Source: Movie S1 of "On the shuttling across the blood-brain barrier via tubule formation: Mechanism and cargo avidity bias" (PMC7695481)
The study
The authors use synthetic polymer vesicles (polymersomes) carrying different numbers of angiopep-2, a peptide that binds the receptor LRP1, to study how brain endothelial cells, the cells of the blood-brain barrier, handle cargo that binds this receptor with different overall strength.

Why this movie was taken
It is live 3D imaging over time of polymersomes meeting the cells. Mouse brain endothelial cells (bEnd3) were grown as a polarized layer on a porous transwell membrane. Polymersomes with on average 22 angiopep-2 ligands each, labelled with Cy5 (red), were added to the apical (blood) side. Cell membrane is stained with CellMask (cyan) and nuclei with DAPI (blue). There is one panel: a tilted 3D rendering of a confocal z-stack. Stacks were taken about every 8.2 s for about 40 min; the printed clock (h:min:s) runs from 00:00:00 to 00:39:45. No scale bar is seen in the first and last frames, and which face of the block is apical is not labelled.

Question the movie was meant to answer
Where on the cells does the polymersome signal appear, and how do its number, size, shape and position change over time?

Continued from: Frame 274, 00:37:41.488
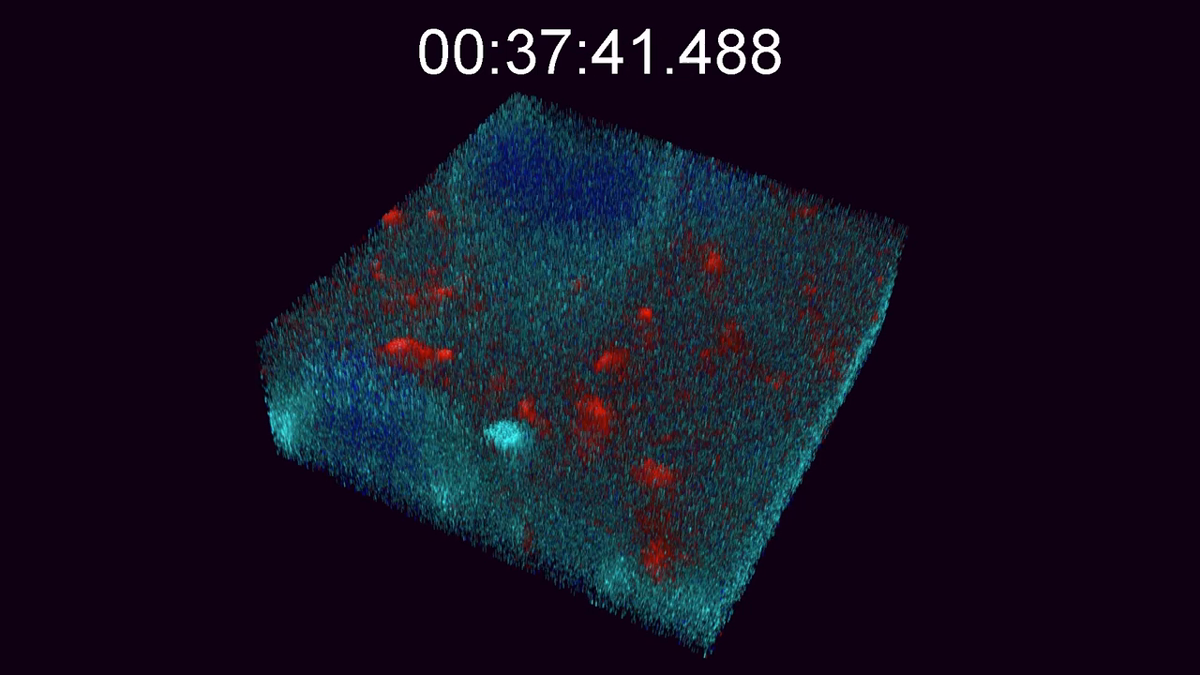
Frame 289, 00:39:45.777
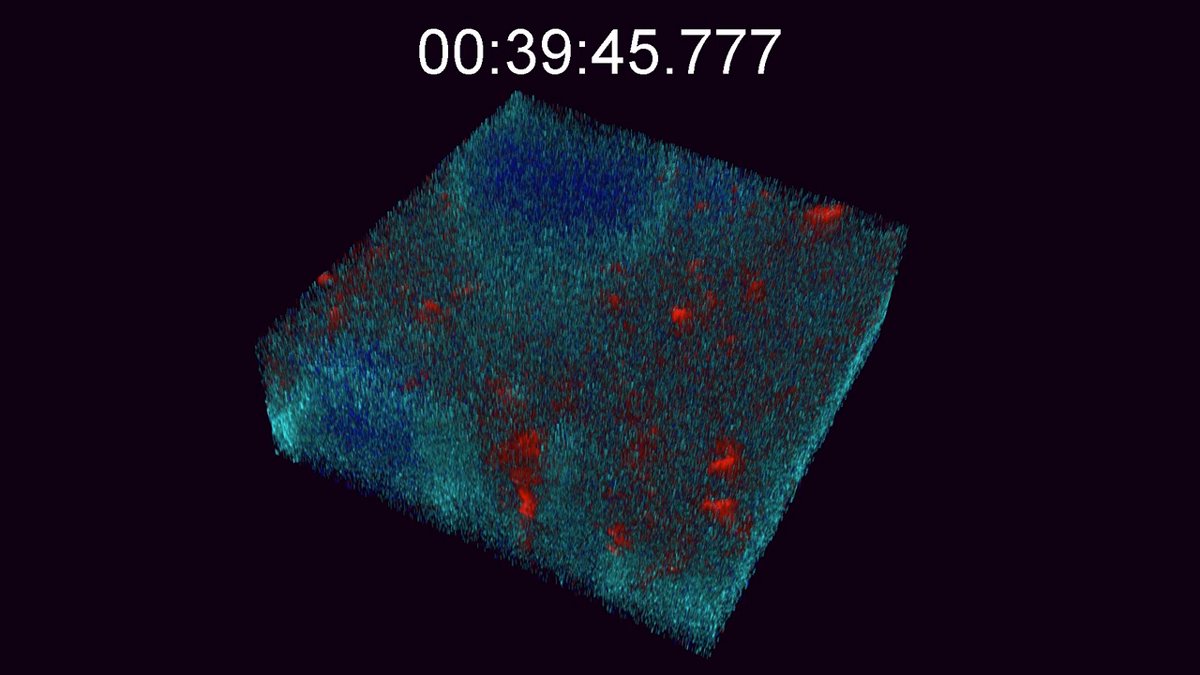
The endothelial layer ends with polymersomes in many places at once: about twenty foci per stack, with a combined area held at about four times the level of the first twenty minutes since the rise at 37:08, though it slackens slightly after 39:20. It is a real rise in cargo at or near the layer, the latest step after the one near 23 minutes, but not proof of uptake. Large bodies keep shifting and changing outline. The one at 38:06 becomes lobed, then loose by 38:22, and is no longer recognisable at 38:39; an elongated one near the cut side at 39:04 is absent by 39:29. A round focus between the two cell bodies stays close to one place from 38:31 to 38:55, so some clumps may be held briefly.

LRP1 could provide such holding. The largest bodies are too bulky for syndapin-2 tubules of the size reported in these cells (PMC8882007), so loosely held clumps explain most of what is seen. Cargo still avoids the nuclei and shows no progression across the layer, so neither transcytosis nor lysosomal storage is demonstrated.

The CellMask-bright body stays bright through 38:06, dims within the next stack, and leaves a faint patch, fitting a drifting fragment that changes depth or breaks up.

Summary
Brain endothelial cells limit passage between themselves, so large cargo mostly crosses by transcytosis. A polymersome with about 22 angiopep-2 ligands can bind several LRP1 receptors, which may cluster and draw membrane into carriers bound for recycling, lysosomes or the brain side.

Cargo beside the layer increases in steps. The layer meets one or a few foci at first, then a single large rod-like body that can be followed from about 2:00 to 13:00 as it tumbles and wanders. One smaller focus is held beside the far perinuclear region from 2:12 until about 3:30. A fine Cy5 haze rises between about 14:00 and 19:00 and then levels off. Foci increase from about 9 to 16 per stack soon after 22:47, stay high, and grow in combined area again from 37:08. A cloud drifts over the far nucleus and neighbouring space from about 30:06 to 31:03, probably an aggregate in the medium. A small streak appears at about 5:30 at the foot of the near cell's wall, peaks near 18:00 to 19:30 and then weakens in place. The cells hold still throughout, while CellMask fades smoothly.

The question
The movie answers this partly. Polymersomes appear in the CellMask-poor space between the cell bodies and along their margins, seldom over nuclei. Their number rises from about 3 foci per stack (0:00 to 3:18) to about 10 (18:00 to 22:40), 15 (23:00 to 32:43) and over 20 (after 37:08), with fluctuations on top. Size and shape vary between small spots, rods, loose clusters and large accumulations; the largest combined area comes at the end. Positions usually change between stacks, although the largest bodies can be followed. On depth, the paper's Movie S2 appears to show the same volume from the opposite side (matching cell shapes and Cy5 cloud). There the foci lie mostly on one side of the membrane sheet, between bulging cell bodies, in a block about 38 × 38 × 12 µm. The apical face is unlabelled, so binding, entry and crossing still cannot be separated.

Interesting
1. The rods are probably tumbling clumps, with moderate to good confidence. On the Movie S2 scale the tracked body is about 4 to 6 µm long, moves about 3 µm per 8 s as in a random walk, and keeps changing angle. Syndapin-2 structures in these cells were reported at about 0.5 µm wide and up to 2 µm long (PMC8882007). Ligand-free polymersomes, LRP1 knockdown and a cell-free membrane would show whether LRP1 matters.

2. Foci and haze avoid the nuclear regions and cell bodies throughout. The pattern is clear; the likely cause is that bulging cells exclude cargo in the fluid beside them, though thin cell margins are not ruled out. Side-on sections with a fluid-phase dye and apical and basal markers would tell.

3. The streak is the only Cy5 deposit that keeps its place for most of the movie, so it is the best candidate for cargo bound to or inside a cell. Its weakening after about 19:30 could be bleaching of cargo that is not replaced, degradation or release. Lysosome and tight-junction markers would help.

4. CellMask signal falls by about half, and a bright patch near the near nucleus fades faster, matching its surroundings by about 25 minutes. With no drift, bleaching is the likely main cause, but dye internalization or membrane remodelling could explain the patch. A no-cargo control with a genetically encoded membrane marker would test this.

